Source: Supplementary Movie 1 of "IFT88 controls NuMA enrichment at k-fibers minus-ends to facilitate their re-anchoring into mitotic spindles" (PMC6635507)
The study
The authors cut kinetochore fibers (k-fibers, the microtubule bundles attached to chromosomes) with a laser in dividing LLC-PK1 pig kidney cells, and test what the intraflagellar transport protein IFT88 does in the spindle.

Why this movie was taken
It follows IFT88 in a live cell before and after a k-fiber is cut. The cell stably expresses mEmerald-IFT88, and microtubules are labelled with SiR-Tubulin. Colours are not stated for the movie; red is most likely tubulin and green IFT88. The spindle is monopolar (kinesin-5 inhibitor STLC); there is no IFT88 depletion. Hoechst was used to find k-fibers but is not evident in the supplied frames. One merged panel, spinning disk confocal; the matching figure uses a projection of 2 planes. By the methods, three images 1 s apart precede ablation, then one every 3 s. The first frame is printed "Pre-ablation"; the last reads 94 (seconds after ablation). Scale not given.

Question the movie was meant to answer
Does the IFT88 signal change after a k-fiber is cut, and if so, where and when?

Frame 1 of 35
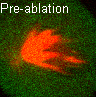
This mitotic kidney cell has built a monopolar spindle: with kinesin-5 inhibited by STLC, the motor cannot slide antiparallel microtubules apart, so the two poles stay together. SiR-Tubulin shows one broad, dense pole, with thick bundles fanning mainly to one side and faint, probably astral, microtubules on the other. The tapering bundles are probably k-fibers, whose plus ends would sit at kinetochores.

In mammalian spindles generally, k-fiber microtubules grow at the kinetochore and shorten at the pole, and dynein with NuMA gathers loose minus ends poleward. A laser cut leaves a kinetochore-attached stub with new minus ends, which such cells usually capture and pull back to the pole [PMC10348741]. The experiment asks whether IFT88, best known for carrying cargo in cilia but also needed for astral microtubules in mitosis [PMC4605505], responds to that damage.

For now mEmerald-IFT88 fills the cytoplasm and is at most slightly richer over the spindle body, with no distinct focus along the fibers. It falls to about two thirds of the cytoplasmic level in a zone among and around the bundles' outer parts. Chromosomes are unlabelled here, but they probably fill that zone and keep the protein out. One long bundle already fades midway before brightening toward its outer end; as this precedes ablation, it probably dips out of the imaged planes or overlaps a second bundle.

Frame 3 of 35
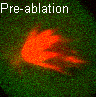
The monopolar spindle holds steady across the three pre-ablation images, which by the methods span about 2 s. Its pole, bundles and faint astral microtubules keep their arrangement. That does not mean the microtubules are static: in other mammalian spindles, tubulin fluxes poleward through k-fibers at roughly a micrometre per minute or less, only a few hundredths of a micrometre in this time, and balanced gain and loss at the two ends would keep fiber length constant.

The bundle with the midway dip keeps it in all three images, so that gap is a pre-existing feature and must not later be mistaken for the cut. mEmerald-IFT88 remains diffuse in the cytoplasm, and its scattered bright specks do not persist from one image to the next, as expected of noise rather than stable particles. A local IFT88 focus that appears after the cut and lasts over several images would therefore stand out from this baseline.

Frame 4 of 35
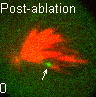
The laser has severed the lowest k-fiber, the one along the edge of the spindle. Its tubulin is now interrupted between the spindle body and a short outer stub, which is presumably still attached to its kinetochore. The stub's inner end should carry the new minus ends, while the pole-side remnant carries new plus ends, which in other spindles usually depolymerize quickly.

A compact mEmerald-IFT88 focus, absent before ablation, sits in the gap against the stub's inner end and clear of the pole-side remnant. At time 0, this suggests that IFT88 from the cytoplasmic pool binds new minus ends, directly or with a partner such as dynein or NuMA. However, laser-damaged material can fluoresce at once in the same place, so one image cannot settle it; a focus that grows or travels with the stub would favour recruitment.

The neighbouring bundle's midway dip has largely filled in, supporting a shift in imaging plane or bundle overlap rather than a break.

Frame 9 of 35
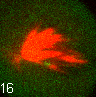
The severed k-fiber stub has begun closing on the pole. Over 16 s its inner end advances by about a third of the stub's bright length and its faint tail withdraws by roughly half as much, while the neighbouring bundle shortens its reach by less. The stub is therefore probably being moved, and its inner end may also be gaining tubulin. Dynein with NuMA at the new minus ends could be pulling it along nearby microtubules, as in other mammalian spindles [PMC5706958]. The pole-side remnant shows no clear shrinkage. Tubulin in the gap rises from about a quarter to nearly two fifths of the stub's brightness, so the gap narrows without being bridged.

The mEmerald-IFT88 focus is brightest in the first image and falls quickly over the next 6 s. After that it stays compact, at a little over twice the cytoplasmic signal, while the whole cytoplasm dims by bleaching. It moves poleward less than the stub, which closes on it. NuMA and dynactin instead build up over seconds to a plateau on cut minus ends and travel with them, while CAMSAP1 peaks at 5-10 s and then declines [PMC5706958]. A focus already maximal at 0 s matches none of these closely; immediate IFT88 binding with partial release would fit, as would laser-damage fluorescence that partly decays.

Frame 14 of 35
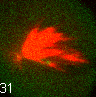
The severed k-fiber is reconnecting to the spindle body. The tubulin gap fills progressively, and by 28-31 s a thin strand links the pole-side remnant to the stub, at nearly half the stub's brightness. The remnant's thick part has lengthened into the gap, while the stub's inner end has hardly moved since 16 s, so added microtubules rather than further transport account for most of this closure. They could be spindle microtubules that capture the stub and serve as a track for dynein, or regrowth from the cut ends; these images cannot separate the two, nor show that the link bears force.

The stub's outer tail meanwhile brightens and reaches slightly farther out again, which could be tubulin addition at the kinetochore or a tilt into the imaged planes.

The mEmerald-IFT88 focus persists in every image beside the new strand. It dims only about as fast as the cytoplasmic pool, so bleaching accounts for most of its fading and the site holds its share of IFT88-channel signal. It also shifts sideways with the fiber as the spindle drifts, so it is bound to the repair site rather than floating free. It has nevertheless kept its place along the fiber while the stub closed on it, so laser-damaged material fixed there remains possible.

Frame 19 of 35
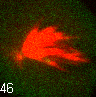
The rejoined k-fiber is consolidating rather than being hauled farther in. The link between pole-side remnant and stub becomes fuller and more continuous, reaching nearly three fifths of the stub's brightness by 46 s, while the stub itself makes no clear poleward progress and its tail keeps the reach it had at 31 s. A stub that stops advancing once linked might be held at a new balance between poleward pull and opposing forces on the chromosome, though tension cannot be read here.

The mEmerald-IFT88 focus stays distinct at the joint, still more than twice the cytoplasmic signal although the absolute signal dims by bleaching. The overlapping tubulin adds almost nothing to this channel, so the focus is not just tubulin showing through. IFT88 may thus remain on the reconnecting fiber. Because the stub has nearly stalled, however, their shared position no longer tests co-travel, and stable laser-damaged material would look similar.

Behind the spindle body, a small tubulin focus with faint radiating microtubules is probably a centrosome with its aster. It has edged closer to the body since the first seconds after the cut, and it carries a weaker mEmerald-IFT88 focus of its own, as expected of a protein known at centrosomes.

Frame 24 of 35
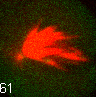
The repaired k-fiber has reached a near-steady state. From 46 to 61 s the tubulin link between the pole-side remnant and the stub stays continuous and about equally full, and the stub neither advances clearly toward the pole nor springs away. A connection that lasts 15 s with no reopening suggests a stable attachment rather than a passing overlap of microtubules. It does not show that the full number of microtubules has been restored, or that the link carries load; the joint is still only about three fifths as bright as the stub. The outer tail stays extended, so its earlier brightening was not a single-image fluctuation, though growth and tilt remain equally possible.

The mEmerald-IFT88 focus remains at the former cut in every image, at about twice the cytoplasmic signal or more. It is clearer at 46, 49 and 58 s than at 52, 55 and 61 s, which is probably noise around a low signal rather than cycles of binding and release. Relative to the bleaching pool it neither accumulates nor is clearly lost, so IFT88 may be retained while the fiber stabilizes; stable laser-damaged material would also fit. The centrosome-like tubulin focus has stopped edging toward the spindle body.

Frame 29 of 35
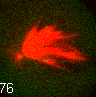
The repaired k-fiber strengthens its joint again after the pause. Between 61 and 76 s the tubulin link rises from nearly three fifths to about 70% of the stub's brightness, so microtubules are probably still being added or bundled there, although a small tilt of the fiber could contribute. The stub's brightest part shifts slightly poleward, but the neighbouring bundle's tip draws in by about as much, so the whole fan has probably moved and the stub shows no separate progress. The joint has now lasted much longer than it took to form, as expected if microtubules are stably crosslinked there, though the load it bears is still unknown.

The mEmerald-IFT88 focus remains on the side of the joint facing the neighbouring bundle, clearest at 64 s and still about twice the cytoplasmic signal at 76 s. With the stub stationary, this cannot separate IFT88 retained on the fiber from lasting laser-damaged material, but it shows no new recruitment.

The centrosome-like focus on the opposite side of the spindle body keeps its aster, including a thin strand that has been there since just after the cut, and keeps its own weak mEmerald-IFT88 signal. That signal is therefore not confined to the cut.

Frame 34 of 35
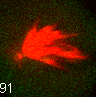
The repaired k-fiber remains joined to the spindle body through 91 s, with no reopening, and the joint keeps filling slowly, reaching about three quarters of the stub's brightness. Reinforcement of the link thus outlasts the movement of the stub by more than a minute, as if microtubules were still being added or bundled after capture. Any poleward creep of the stub's thick inner part is hardly larger than the variation between images. Continued slow transport is therefore possible, while the fast phase of repair is over. The balance of forces on the chromosome may now resemble that on an uncut fiber, but this movie does not measure it.

The mEmerald-IFT88 focus stays detectable at the joint in every image, at more than twice the cytoplasmic signal through 88 s and about twice at 91 s. Its absolute dimming since the first seconds runs close to that of the cytoplasmic pool. A signal that bleaches in step with mEmerald is probably largely mEmerald-IFT88, either bound at the repaired ends or trapped in damaged material; fluorescence made by the laser is not excluded. The centrosome-like focus keeps its aster and thin strand, with no sign of a late response to the cut.

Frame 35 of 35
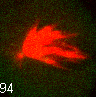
The repaired k-fiber ends the movie still joined to the spindle body, with no real change in the last 3 s. The stub's thick inner part reaches about as far out as before, or marginally farther, so there is no lasting poleward creep. The stub is better described as stalled, probably with poleward pull balanced by opposing forces on its chromosome. The centrosome-like focus and its thin strand also persist unchanged.

The mEmerald-IFT88 focus is still present at the joint, on the side facing the neighbouring bundle, at nearly twice the signal of the bleached cytoplasm.

For this one cell, then, the IFT88-channel signal does change: it appears at the cut at time 0, is strongest in that first image, falls over the next 6 s or so, and then persists to the end, fading mostly as the whole pool bleaches. That fits immediate IFT88 binding at the new minus ends, part released and part retained through reconnection. It would also fit protein trapped in, or fluorescence made by, laser-damaged material. Cutting fibers in cells without mEmerald-IFT88 would test the last of these. With no IFT88 depletion here, the movie cannot show that repair needs it.

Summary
This LLC-PK1 cell's k-fibers fan from a monopolar spindle because STLC blocks kinesin-5. Before the cut, mEmerald-IFT88 fills the cytoplasm without a focus on the fibers and is reduced where chromosomes probably lie. At 0 s the laser has severed the lowest k-fiber, leaving an outer stub, presumably attached to its kinetochore. An IFT88-channel focus sits in the gap, near the stub's inner end where new minus ends are expected. By 16 s the stub has closed slightly on the pole, consistent with the dynein and NuMA pulling known from other mammalian spindles [PMC5706958].

By 28-31 s a thin tubulin strand bridges the gap. Captured spindle microtubules, regrowth from cut ends, or both could have supplied it. The stub stalls, but the joint keeps filling: it holds about a quarter of the stub's brightness at 0 s, nearly three fifths at 46-61 s and about three quarters by 91 s. It stays closed to 94 s. The movie does not measure load or count microtubules.

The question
Largely answered for where and when. The IFT88-channel signal is absent as a focus in frames 1-3 and appears in the gap in frame 4 (0 s), already at its brightest, nearly three times the cytoplasm. It falls by frame 6 (6 s), then stays about 2-2.5 times the cytoplasm through frame 33 (88 s) and about twice in frames 34-35 (91-94 s). Cytoplasmic signal halves after the cut, so most later dimming is bleaching, not loss from the site. The focus drifts sideways with the fiber but moved poleward less than the stub.

What it is remains unresolved: IFT88 bound at new minus ends, or laser-damaged material that traps protein or fluoresces. Fading in step with the mEmerald pool favours mEmerald-IFT88. In the paper's other two cutting movies, three cuts left no comparable bright focus and one left only a faint, brief one, so damage fluorescence is not inevitable, though reporters and settings may differ. One cell without depletion cannot show that repair needs IFT88.

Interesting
1. The pole-side remnant shows no clear shrinkage from 0 to 16 s and later extends into the joint, although such segments usually depolymerize quickly [PMC10348741]. Its ends might be stabilized, or shrinkage may have finished before the first image, or other microtubules may lie there. Confidence is moderate that it persists, low on the cause. Faster imaging with an EB protein marker would help.

2. The stub stalls once linked, while its outer tail, first drawn slightly inward, brightens and extends again between about 22 and 31 s. Kinetochore-end growth could be offsetting poleward pull, as cut k-fibers elsewhere regrow while being transported [PMC10348741], but the tail may have tilted into focus. Confidence is moderate for the stall, low for growth. Photoactivated tubulin with a kinetochore marker, imaged in full stacks, would separate growth from tilt.

3. A tubulin focus with an aster lies behind the spindle body and carries its own weak IFT88 signal, so it is probably a centrosome set apart from the main convergence of k-fibers. It edges toward the body until about 46 s, then stops, though drift in depth could mimic this. Confidence is moderate for the identity, low for any link to the cut. Centrin and NuMA labelling in cut and uncut STLC-treated cells would test this.

